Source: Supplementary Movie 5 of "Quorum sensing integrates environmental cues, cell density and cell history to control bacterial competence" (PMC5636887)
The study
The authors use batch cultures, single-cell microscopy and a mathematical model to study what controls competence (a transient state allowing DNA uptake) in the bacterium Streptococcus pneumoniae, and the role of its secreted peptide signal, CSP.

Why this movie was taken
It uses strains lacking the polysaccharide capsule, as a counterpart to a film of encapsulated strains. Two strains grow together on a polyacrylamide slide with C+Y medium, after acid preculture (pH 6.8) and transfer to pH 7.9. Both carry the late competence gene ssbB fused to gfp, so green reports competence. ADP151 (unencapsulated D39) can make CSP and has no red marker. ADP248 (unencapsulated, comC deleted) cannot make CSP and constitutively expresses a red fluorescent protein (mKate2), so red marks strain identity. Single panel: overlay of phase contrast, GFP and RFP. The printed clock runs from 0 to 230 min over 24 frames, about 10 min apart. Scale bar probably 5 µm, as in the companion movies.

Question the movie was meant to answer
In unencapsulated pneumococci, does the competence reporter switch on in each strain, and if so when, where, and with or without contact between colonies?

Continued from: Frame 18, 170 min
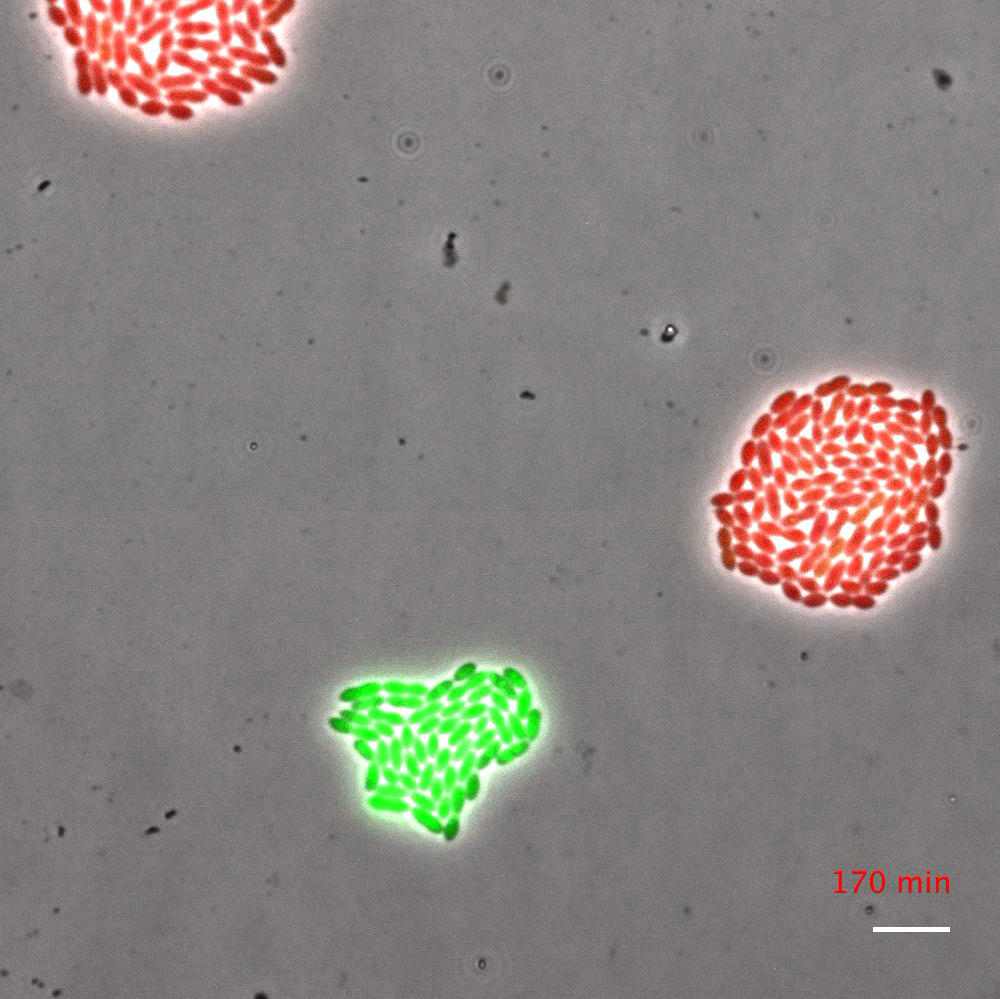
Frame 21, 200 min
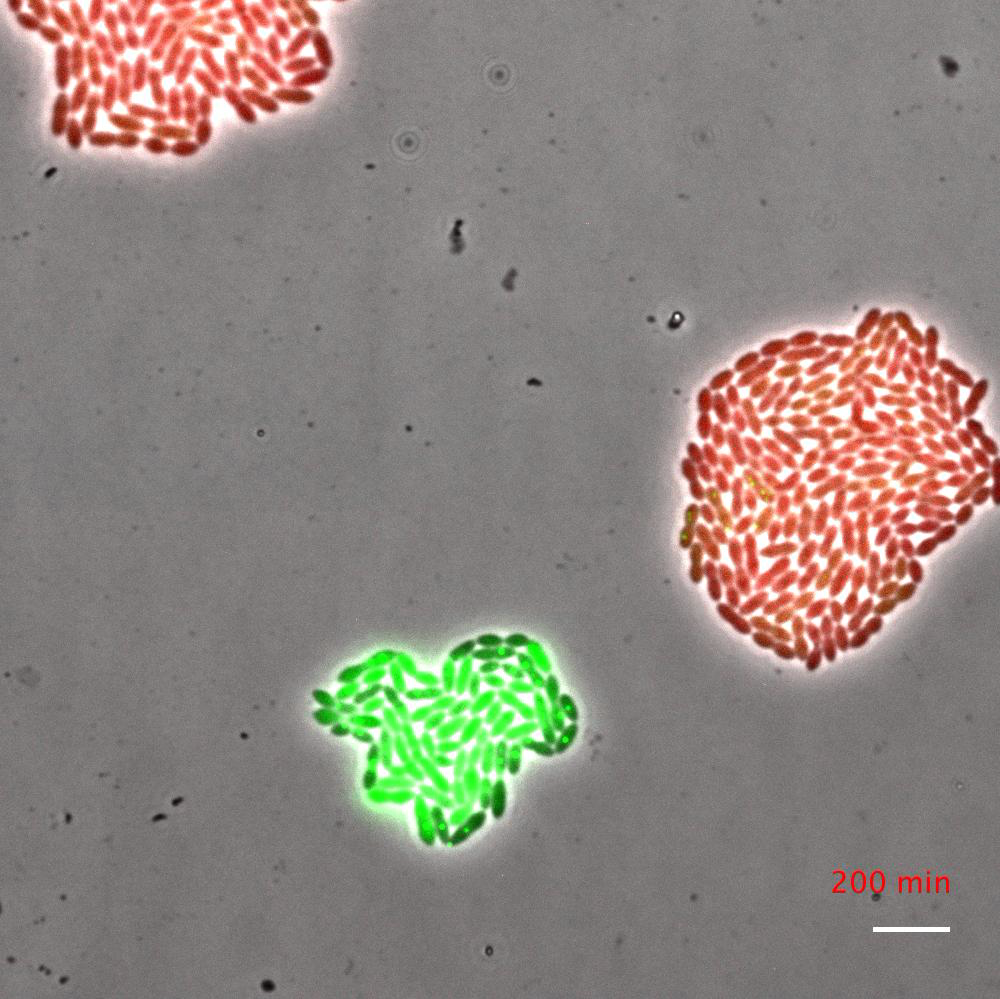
More ADP248 cells become SsbB-GFP-positive while ADP151 dilutes its reporter, still without contact across a gap of about 11 µm. A weakly positive pair at ADP248's facing margin persists, gains a focus by 190 min and is brighter, with several foci, by 200 min. Nearby interior cells also form foci, and this patch becomes the brightest in the colony. That sustained rise argues against flicker, and the bias toward ADP151 strengthens the case for diffusing CSP, although responders clustered by shared ancestry could look similar. Fainter signal covers about half of this colony's cell area and less of its more distant one. The broad rise levels off by 190–200 min, so the patch is now gaining on its surroundings. ADP248 nearly doubles in area even as its mKate2 begins to dim.

ADP151 grows only about 1.5-fold, so the producer now clearly lags the receiver. Many marginal cells are dim except for sharp SsbB-GFP spots, often near a pole. From other work, the competence regulators ComD and DprA gather at one pole of competent cells [PMC7665891]; SsbB might share that site. Dilution of the diffuse pool probably exposes a retained, clustered pool; new foci from another competence episode are less likely but not excluded.

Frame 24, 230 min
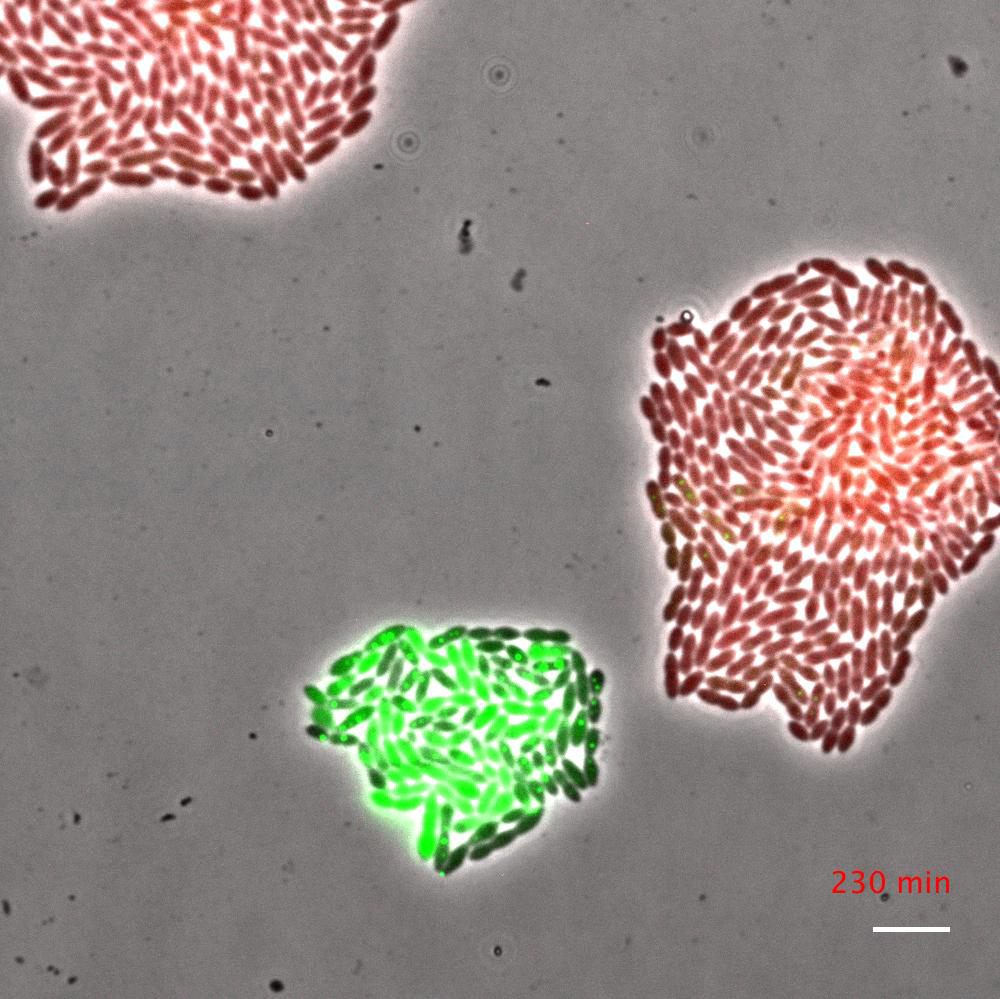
ADP248's response does not take over: its broad faint signal recedes, leaving a bright local patch, although ADP151 is now only about 4 µm away, still without contact. SsbB-GFP persists as foci in cells along the facing flank, where the responders have probably divided and shared it among daughters. A few cells on another edge also show foci by 230 min. Elsewhere GFP falls almost to its starting level in both ADP248 colonies, faster than one doubling of growth would dilute it. Loss of new synthesis is probably part of this, but mKate2 also drops by about a third, so reduced fluorophore maturation or an imaging change may contribute. The closest ADP248 cells are not the brightest, arguing against a simple distance gradient; ADP151 may already have stopped releasing CSP, or the patch may reflect lineage.

ADP151 expands about 1.5-fold and its saturated region breaks up, with dim, focus-bearing cells now common inside too. A few elongated cells at its margin barely divide and stay saturated, supporting dilution as the cause of fading.

ADP248 also expands. Its mKate2 stays brightest in a crowded centre, probably where cells pile into a second layer, so central brightness need not mean higher expression.

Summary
In pneumococci, CSP activates ComD and ComE, which raise CSP production and, through ComX, late genes such as ssbB; this loop is known from other work. Until about 80 min, CSP-producing ADP151 and comC-deleted ADP248 grew alike, doubling roughly every 35 min without clear SsbB-GFP. ADP151 then switched on nearly as a unit: unequal signal at 90 min, essentially all cells positive and the display saturated by 100 min. Its roughly sixteen cells elongated without dividing until 110 min, although biomass kept rising, consistent with the ComM-linked delay known from other work [PMC5696345]; nearly all had divided by about 120 min. From 170 min SsbB-GFP faded unevenly, leaving foci in dim cells. This fits dilution of a stable protein after DprA shuts the loop down, although shut-off itself was not visible. ADP248 never paused visibly and later outgrew ADP151. It showed a first hint of SsbB-GFP at about 110 min and clear cells from 150–170 min; faint signal then covered about half of the nearer colony's cell area by 190–200 min. By 230 min this had receded, as mKate2 also dimmed, leaving a patch with foci.

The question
ADP151 clearly switches on colony-wide at 90–100 min, about 23 µm from ADP248, so its activation needed no contact with ADP248. Contact among ADP151 siblings was present throughout, so its role in their switch is untested. ADP248 responds later, weakly and unevenly, first toward and along the flank facing ADP151, and faintly in a colony nearly 40 µm away. The colonies never touch, and the gap is still about 4 µm at 230 min, so contact is not required for this weak response, while its effect on a strong one is untested. Diffusing CSP is the likeliest cause: in the study's two films of the encapsulated comC mutant alone, no signal develops in 170 min. Beside an encapsulated producer about 13 µm away, that mutant lights up within about 10 min of its neighbour, in most cells. ADP248's slower, weaker response could reflect the missing capsule, the wider gap or the smaller number of producers. With no film of ADP248 alone, peptide-independent firing is not fully excluded and the capsule's effect cannot be judged.

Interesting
1. ADP151 skipped about one division during its switch while its cell area still grew about 1.6-fold, like ADP248's. This could protect DNA uptake and integration before division. I am fairly sure of the delay, less of the cause; deleting comM should remove it.

2. After matched early growth, ADP151 lagged from about 140 min, expanding about 1.5–1.65-fold per 30 min against nearly two-fold for ADP248. A few elongated ADP151 cells at the margin also stay saturated and barely divide at 230 min, beside dim siblings. Competence may leave a lasting growth cost, or some cells may have failed to exit or been damaged. Confidence is moderate, from one colony of ADP151. Lineage tracking with a short-lived early competence reporter, a viability stain and a comE-deleted control would separate these.

3. SsbB-GFP foci sit near mid-cell at onset and often near poles after the diffuse pool fades, and the brightest ADP248 responders cluster in one patch. From other work, DprA foci also move from the centre to one pole [PMC7665891]. SsbB foci could be such sites, inherited stores or aggregates, and the patch a lineage sharing them. I am confident of the foci, unsure of their meaning. Photoconvertible SsbB with lineage tracking, plus labelled incoming DNA, would test inheritance and function.

